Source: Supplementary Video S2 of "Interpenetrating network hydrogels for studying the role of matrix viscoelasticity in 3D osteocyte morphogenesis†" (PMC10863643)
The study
The authors embed mouse osteocyte-like IDG-SW3 cells, first pre-differentiated in 2D for 14 days, in soft alginate-collagen hydrogels of matched stiffness but different stress relaxation speed, and study the cells' shape, differentiation and function.

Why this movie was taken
It is a proof-of-concept test of live-cell calcium imaging in 3D. Cells had spent 7 days in the slow-relaxing gel, in an idenTx 3 chip. They are loaded with Fluo-4, a dye that is brighter when intracellular calcium rises. The cell line also carries Dmp1-GFP, a green reporter of the early osteocyte stage, whose emission overlaps with Fluo-4, so one signal contains both and steady brightness need not mean calcium. A chemical agonist of the TRPV4 ion channel (GSK1016790A) is given; the related supplementary figure compares a baseline with the agonist condition. The file opens with text cards. Frame interval, time of agonist addition and scale for this movie are not known from the text available.

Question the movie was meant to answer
Does the fluorescence of cells in the gel change when the TRPV4 agonist is given, in which cells, and with what time course?

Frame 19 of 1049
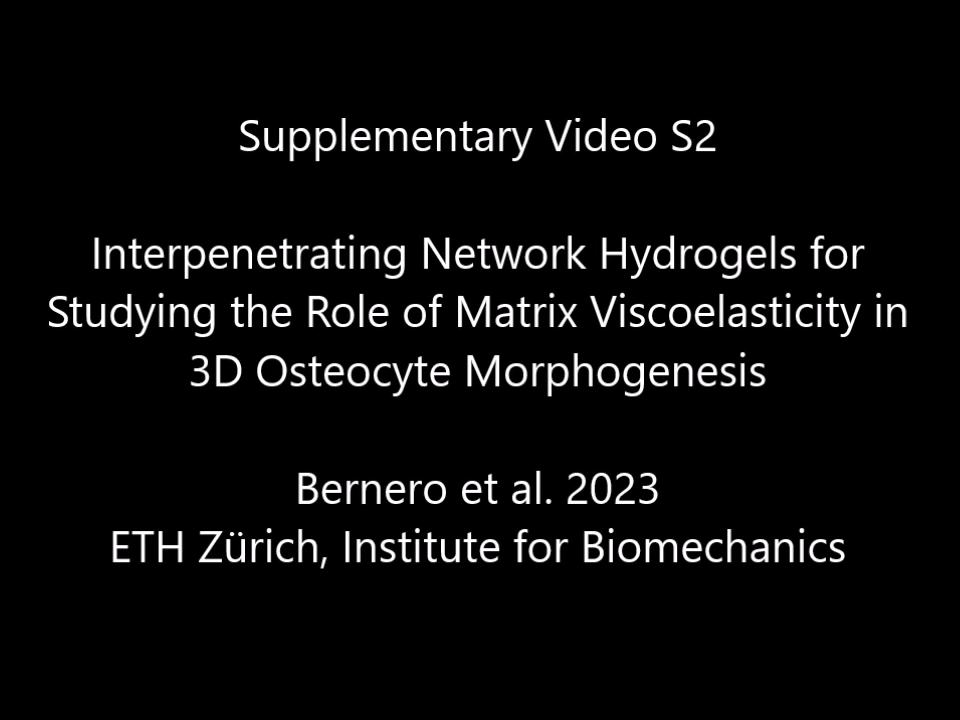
Osteocytes are the mechanosensing cells of bone, and the IDG-SW3 cells studied here are on their way to becoming them. After 14 days of differentiation in 2D, they spent 7 days inside a soft alginate-collagen network that relaxes stress slowly, so a cell pushing out a process meets a matrix that yields only gradually. TRPV4 is a calcium-permeable cation channel in the plasma membrane; in bone cells it has been linked to sensing fluid flow and swelling. Resting cytosolic calcium is about ten-thousand-fold lower than outside, so opening TRPV4 lets calcium rush in, and release from the endoplasmic reticulum can amplify the rise before pumps clear it. GSK1016790A opens the channel without any mechanical force, and so tests whether the embedded cells have functional TRPV4 and a working calcium response, rather than whether they sense load. Fluo-4 should brighten as calcium rises, whereas Dmp1-GFP, made through gene expression, should add a nearly constant background over short times; only change within a cell is therefore informative.

This opening frame is a title card with no cells, so it reveals nothing about their resting calcium, shape or connections. The baseline must come from the first cell images before agonist.

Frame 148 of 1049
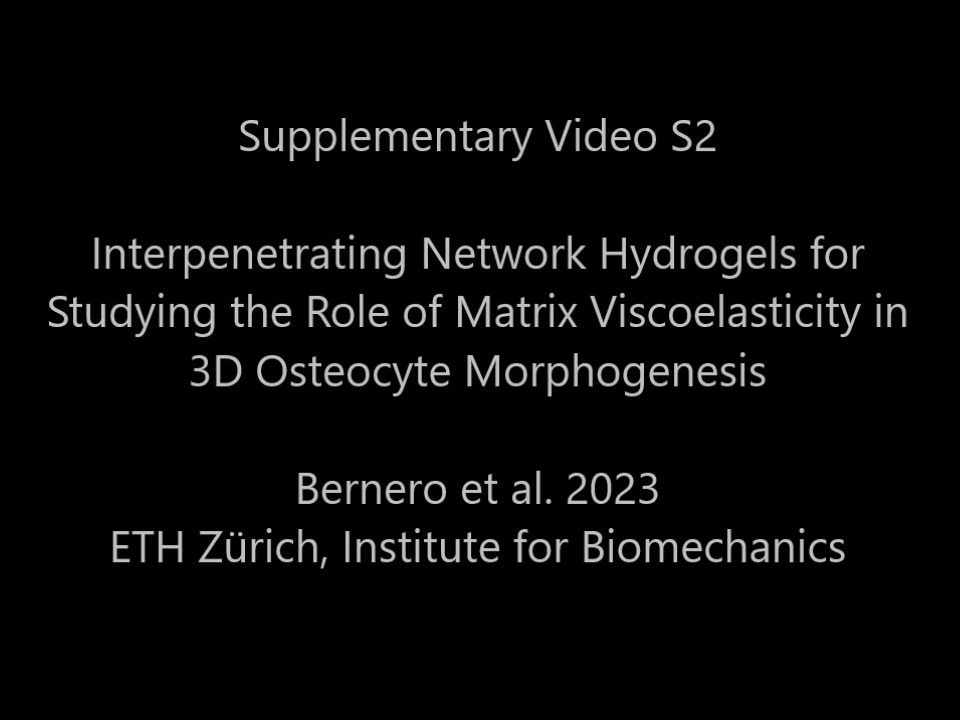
The cells have still not been shown: the title card is only fading out, so the dimming is an edit and carries no information about calcium, dye loading or Dmp1-GFP. Nothing about the response to TRPV4 activation can be inferred from this interval, and frames spent on cards should not be counted as baseline time when judging how quickly cells respond.

When the cells appear, the useful comparison will be each cell with itself. A cell that starts bright could be rich in Dmp1-GFP, heavily loaded with Fluo-4 or already high in calcium, and a single image cannot separate these. A fast rise in that cell after agonist would favour calcium, because making new GFP takes hours. Differences in onset between cells could reflect how the agonist diffuses through the gel as well as how much TRPV4 each cell carries.

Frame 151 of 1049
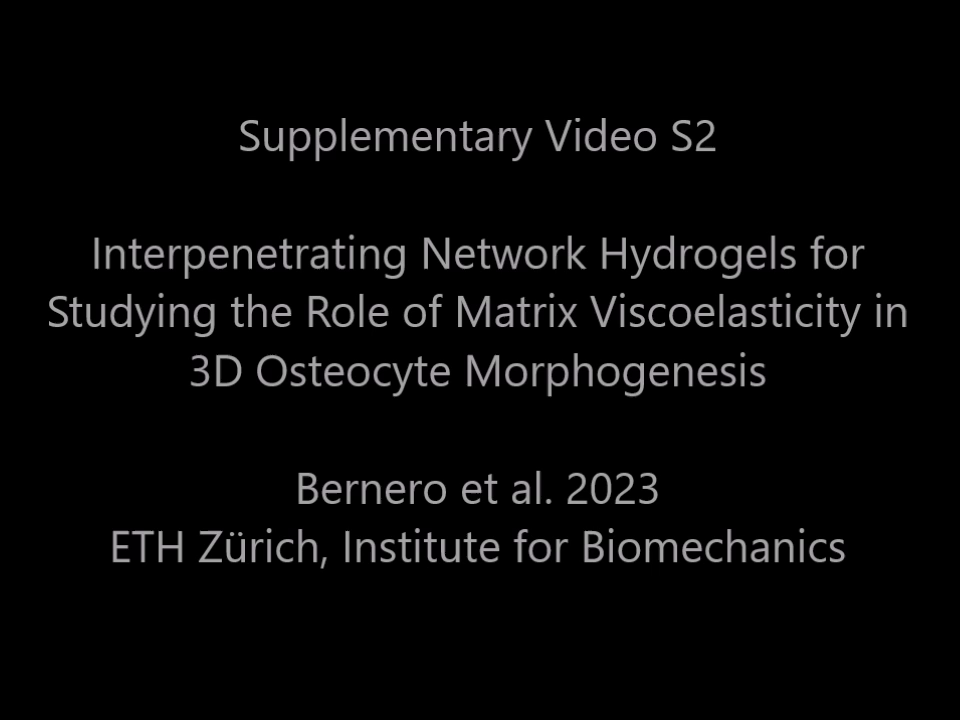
The osteocytes remain out of view: these three frames only continue the fade of the title card, so they show nothing about intracellular calcium, Dmp1-GFP or the cells' response to TRPV4 activation. The baseline has not yet begun, and the earlier reading stands.

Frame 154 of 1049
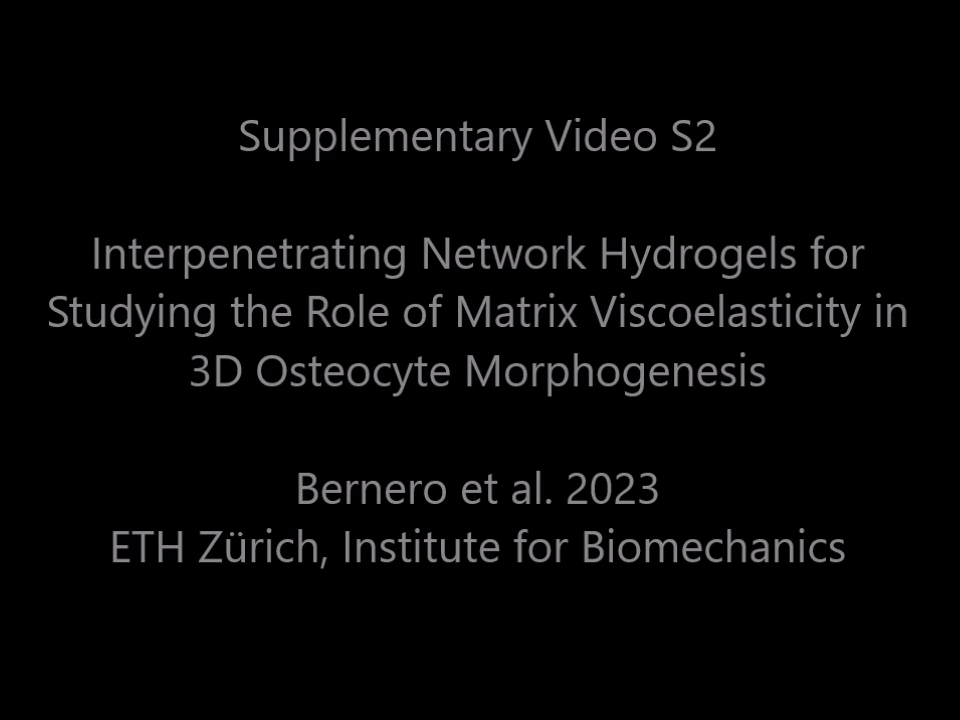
The embedded cells are still not in view: the title card only fades further, so this interval gives no evidence about their calcium, their Dmp1-GFP level or their response to TRPV4 activation. The baseline has yet to start, and nothing here changes the earlier reading.

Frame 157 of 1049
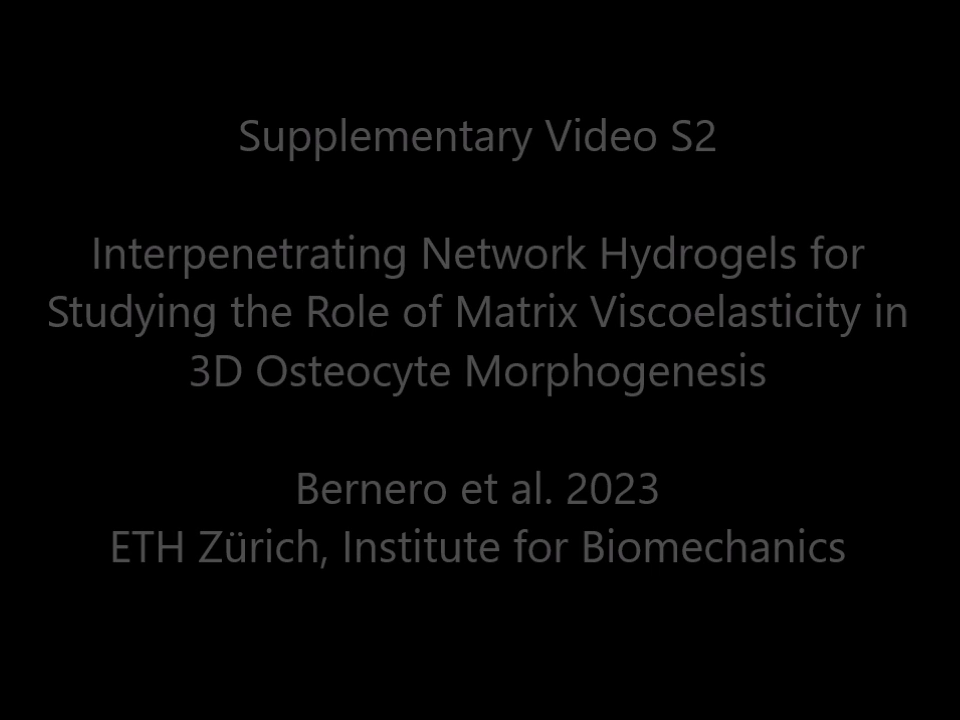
The osteocytes have not yet appeared: the title card is still fading, so this interval says nothing about their calcium, their Dmp1-GFP or whether TRPV4 activation changes either. No cell image has been available for a baseline, and the earlier reading is neither supported nor weakened.

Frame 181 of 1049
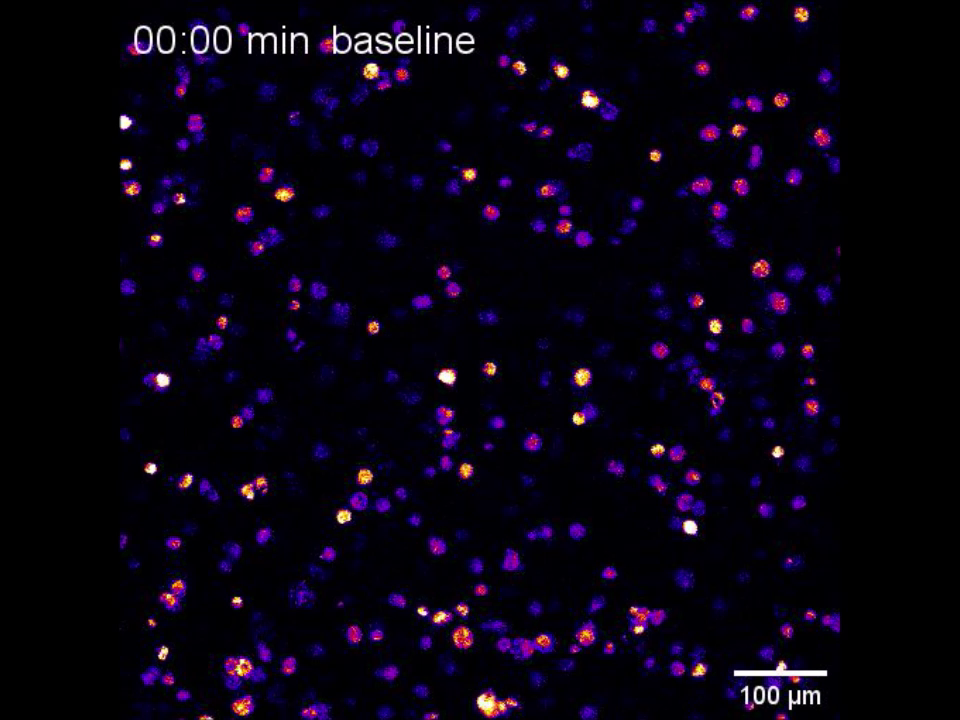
The embedded cells are now seen at rest, before TRPV4 is activated: the movie's clock reads 00:00, labelled baseline. Most cells are compact and rounded, roughly 10 to 20 µm across, either lying alone or touching in small clusters. No long processes or connected network can be made out, although thin dendrites could be too faint or out of focus to see. A slowly yielding gel may be holding them round, but a faster-relaxing gel would be needed to test that.

Brightness already differs widely, with faint, intermediate and very bright cells side by side, sometimes in contact. This probably mixes differences in Dmp1-GFP, Fluo-4 loading, resting calcium and depth; some of the brightest cells could be damaged cells that no longer hold calcium down. Cells already displayed near the maximum could hide a later rise, so dim and intermediate cells will be the most informative responders.

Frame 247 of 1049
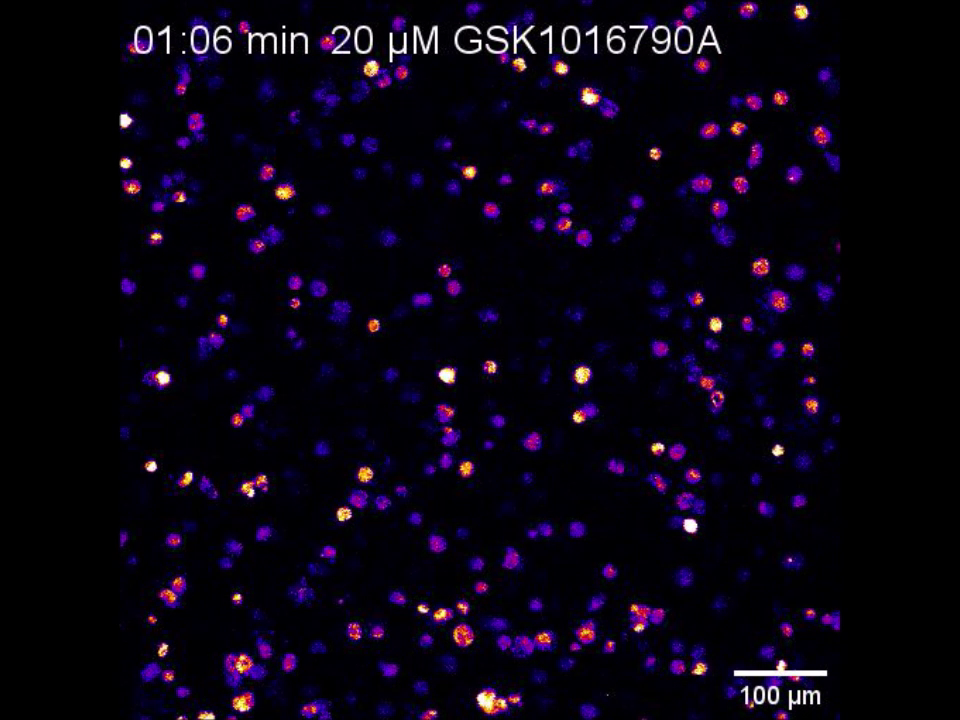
The cells hold steady through a minute of baseline: neither isolated nor clustered cells show a clear calcium transient, and faint and bright neighbours keep their ranking. Resting influx and calcium clearance therefore seem balanced, although constant Dmp1-GFP could mask small oscillations.

By 01:06 the label reads 20 µM GSK1016790A, yet no cell has shown a rise that can be credited to calcium. In other work 10 nM of this agonist is enough to open TRPV4 (PMC3038856), so the dose is far above what is needed once it arrives. The lack of response so far may mean the drug is still diffusing through the gel, which takes seconds over 100 µm but many minutes over a millimetre; few functional channels would look the same at this point.

All cells have just moved together by about 2 µm, so the gel or chip probably shifted during addition. Two cells brighten by more than a quarter and at least one dims in step with this shift, which a changed focal plane explains most simply; only a rise that starts apart from the movement should count as calcium entry.

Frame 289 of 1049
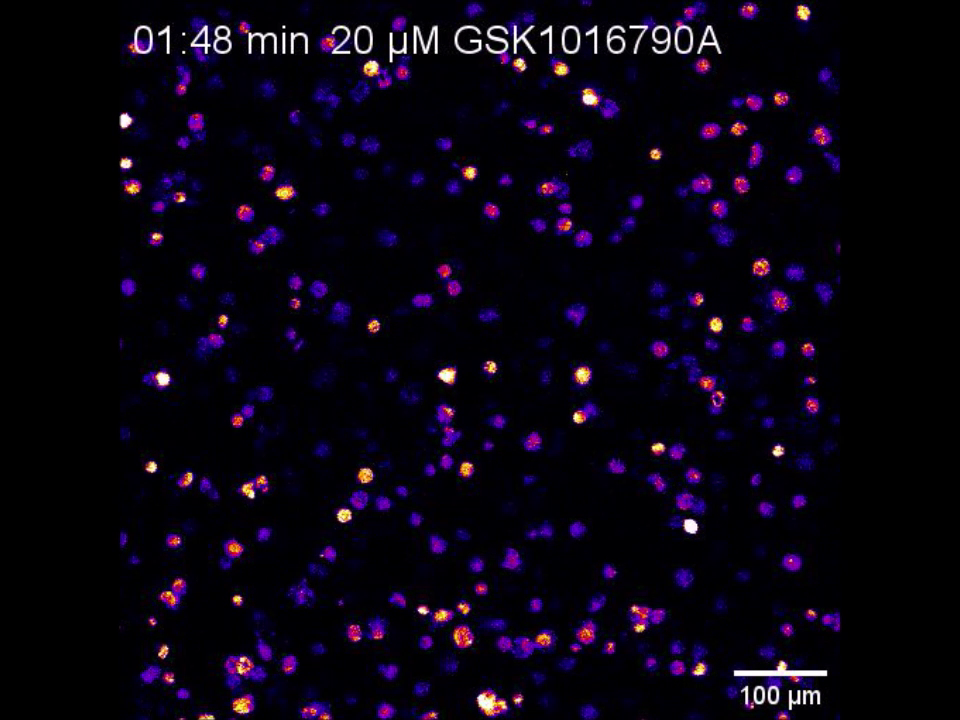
Embedded cells now begin to respond, probably because agonist is reaching them and calcium is entering through TRPV4, while most of the population stays at baseline. The first rises come at about 01:15 to 01:18 in two cells, one at an edge of the imaged gel and a clear, previously dim one in the same half, which more than doubles by 01:27 and stays bright through 01:48. Further single cells follow at about 01:30, 01:36 and 01:39, and another begins at about 01:48, making at least seven. The rises take seconds, too fast for new Dmp1-GFP, and a focal shift should have changed close neighbours too, yet most of those stay dim.

The responders are isolated, but their order is not random: those nearest the first edge go first and cells progressively farther across the gel go later. No spread between touching cells is seen, so a drug front diffusing in from that side is the likeliest cause of the delays, with each cell answering on its own; a released signal such as ATP spreading through the gel is a less likely alternative. Separately, some cells stepped up and others down when the gel shifted and then stayed there, which looks like refocusing. A brightness that persists in the early responders fits continued channel opening outpacing clearance so far.

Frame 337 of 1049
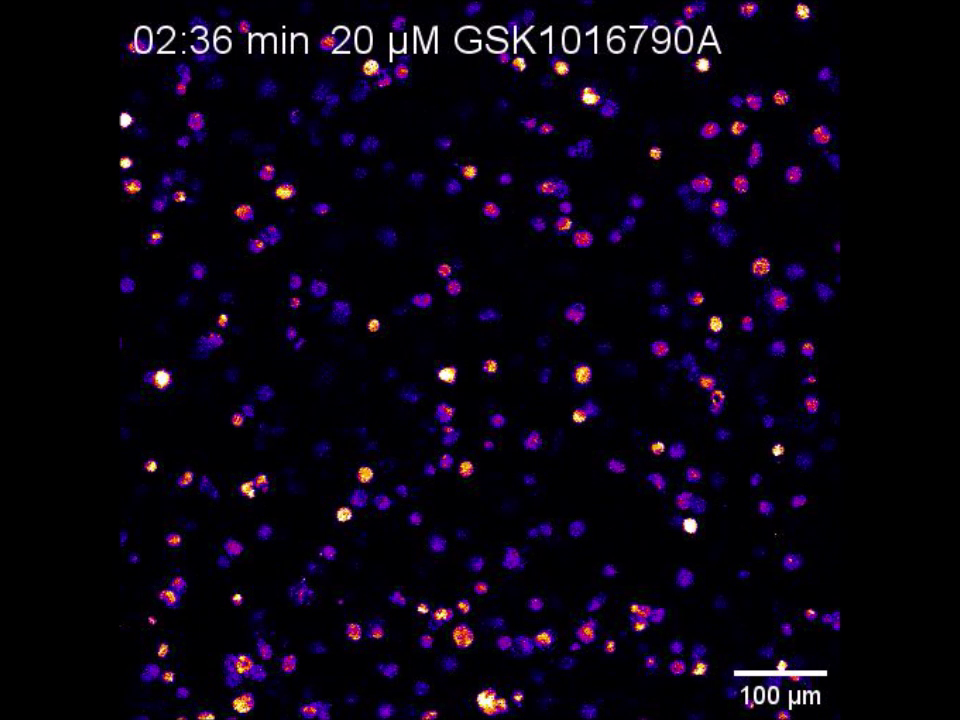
The agonist has still not produced a population-wide calcium rise, but the sequence of single-cell rises has now reached the far side of the gel. A dim cell there rises at about 02:00, a cell near the edge opposite the first responders jumps from intermediate to near-maximal brightness at about 02:18 to 02:24, and others on that side begin a slower rise near 02:24. The first nine responders thus follow their distance across roughly 700 µm of gel within about a minute. Such an order fits a drug front arriving from one side. Spontaneous transients should not be ordered, and a jolt that moved the whole gel at once should not have produced a delay that grows with distance.

The early responders are meanwhile recovering. The first clear one peaks near 02:00, is halfway down by about 02:27 and is still above its starting level at 02:36, so its rise lasts about a minute at half height. Loss of Dmp1-GFP or bleaching would not reverse so selectively. Calcium removal has probably caught up as influx or store release fell. TRPV4 current also peaks near one minute and then partly desensitises under this agonist in transfected HeLa cells, although calcium there stayed high for over 30 min (PMC3038856), so desensitisation alone may not explain the recovery.

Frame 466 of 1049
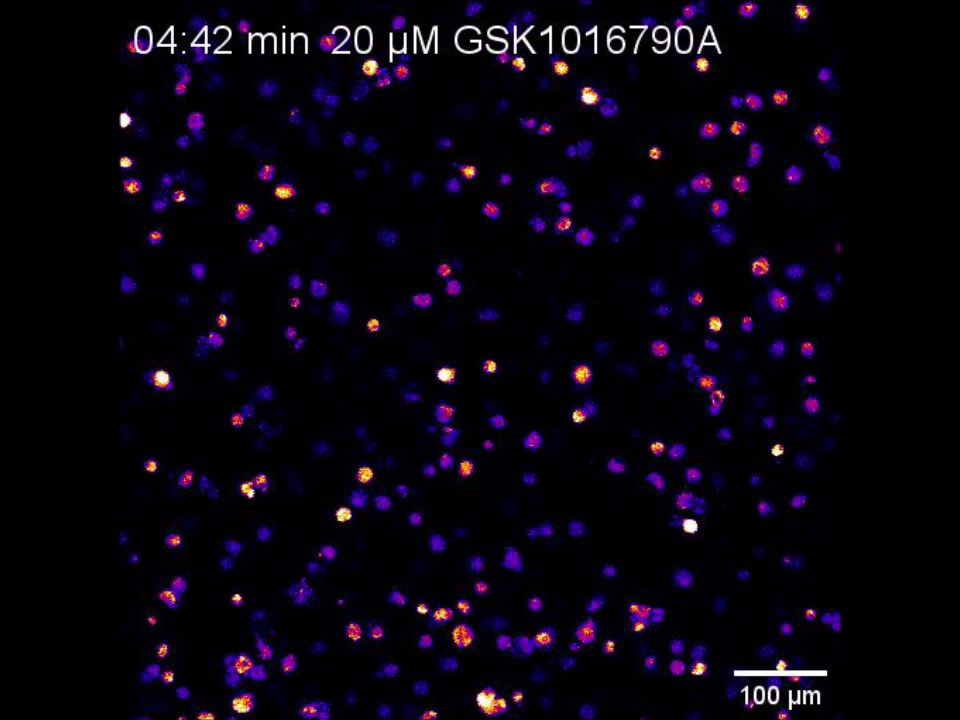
Calcium rises reach a last few cells and then give way to clearance. Two cells on the late-responding side of the gel fire brief transients, one peaking at about 03:00 and the other at about 03:09, each only some 20 to 25 s wide at half height. Two more on that side peak near 03:00 and fall back, one of them, in a loose group, between 03:18 and 03:39. No further abrupt rises start before 04:42.

The larger responders recover more slowly. An isolated cell near the middle of the gel is half recovered by about 03:18 and still a little above its starting level at 04:42, and the near-maximal responder has come down only slightly. Neighbours largely hold their level, so bleaching or a focal shift cannot explain such selective, staggered losses; dye leakage in single cells remains possible. Calcium is probably being returned to the endoplasmic reticulum or pumped out, each cell on its own schedule, while a residual signal could be Dmp1-GFP and resting Fluo-4.

About 13 cells of some 300 have now given a clear transient. Since the order of responses suggests that drug has crossed the field, slow delivery is a poor explanation for the silent majority; little functional TRPV4, or a signal dominated by Dmp1-GFP, fits better. Very bright cells remain uninformative because they may be saturated.

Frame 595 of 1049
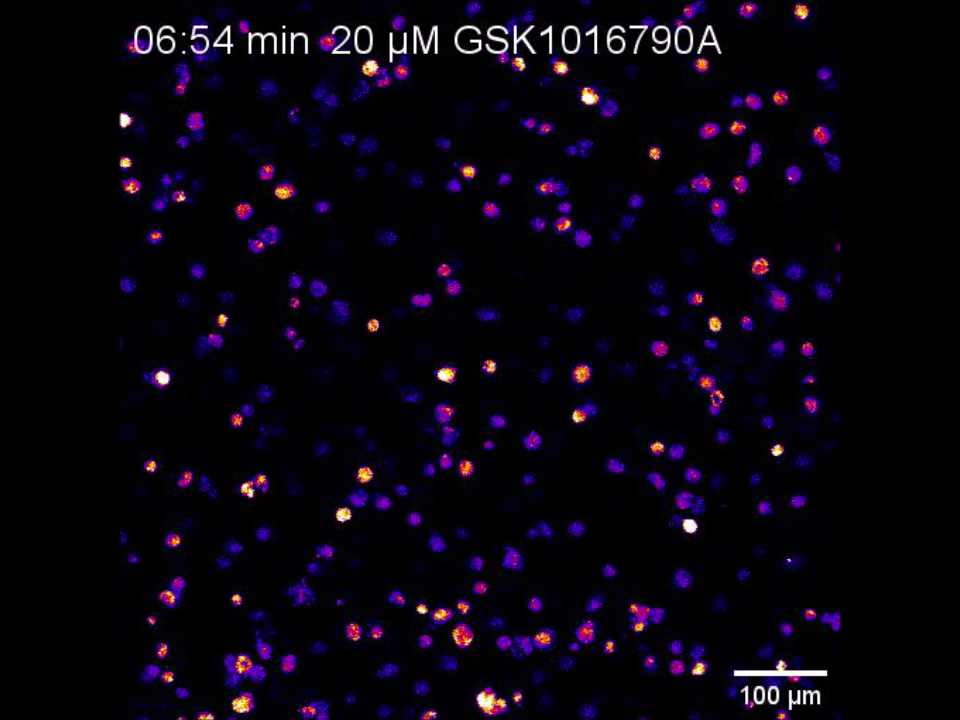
The cells now only clear calcium, with agonist still nominally present: from 04:42 to 06:54 no cell shows a clear new transient, and most bright and dim neighbours keep their ranking. The strongest responder, near the far edge, falls about halfway back toward its starting level by 06:30 or so, and the isolated responder near the middle returns to baseline. These declines are far larger than the roughly 2% loss of the typical cell, so they are probably calcium removal rather than bleaching. In most cells influx and removal seem balanced, although Dmp1-GFP probably supplies part of the steady signal.

This quiet also argues against spontaneous transients, since ongoing spontaneous activity should have continued here. The events clustered in the two minutes after the agonist label and crossed the gel in order, which favours agonist arrival. Fluid disturbance is less likely: in the authors' companion recording under flow, responding cells often gave spikes of only about 10 to 25 s, sometimes repeated, whereas most rises here were single and lasted a minute or more. Without a vehicle or blocker control, TRPV4 is still not proven.

In other cells, strong TRPV4 activation can overload calcium and kill; here no widespread swelling or dye loss is visible, consistent with limited channel activity in most cells.

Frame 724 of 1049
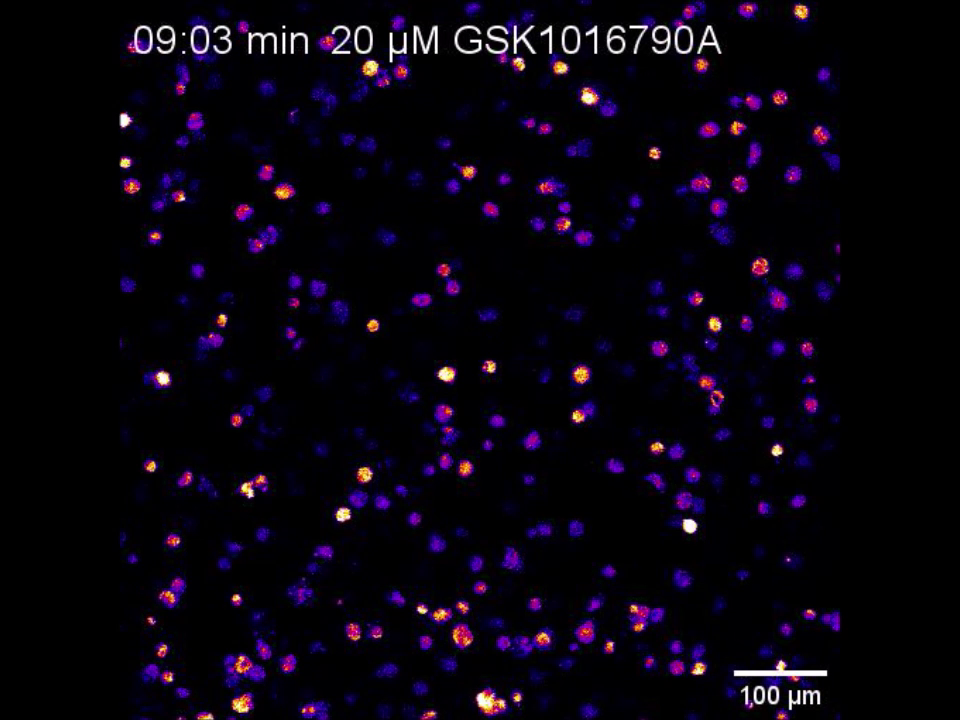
The cells stay quiet from 06:54 to 09:03: none shows a clear calcium transient, and bright and dim neighbours keep their ranking, with only frame-to-frame flicker inside most of them. The strongest early responder continues to drift down and is now fairly close to its level before the agonist, which fits the end of a long clearance. The quiet has lasted more than four minutes, so the early events look still more like a single brief response to the addition.

Slow delivery is not a likely reason for the silence of most cells, because the earlier rises crossed the whole field in order within about two minutes, and about eight minutes have now passed since the agonist label. Low functional TRPV4, early desensitisation or poor reporting by the dye seems likelier.

Several bright cells have a patchy interior, and one at the right of the gel keeps a dark centre ringed by signal. Such unchanging patterns suggest dye held in organelles or excluded by a vacuole, which would make those cells poor reporters of cytosolic calcium.

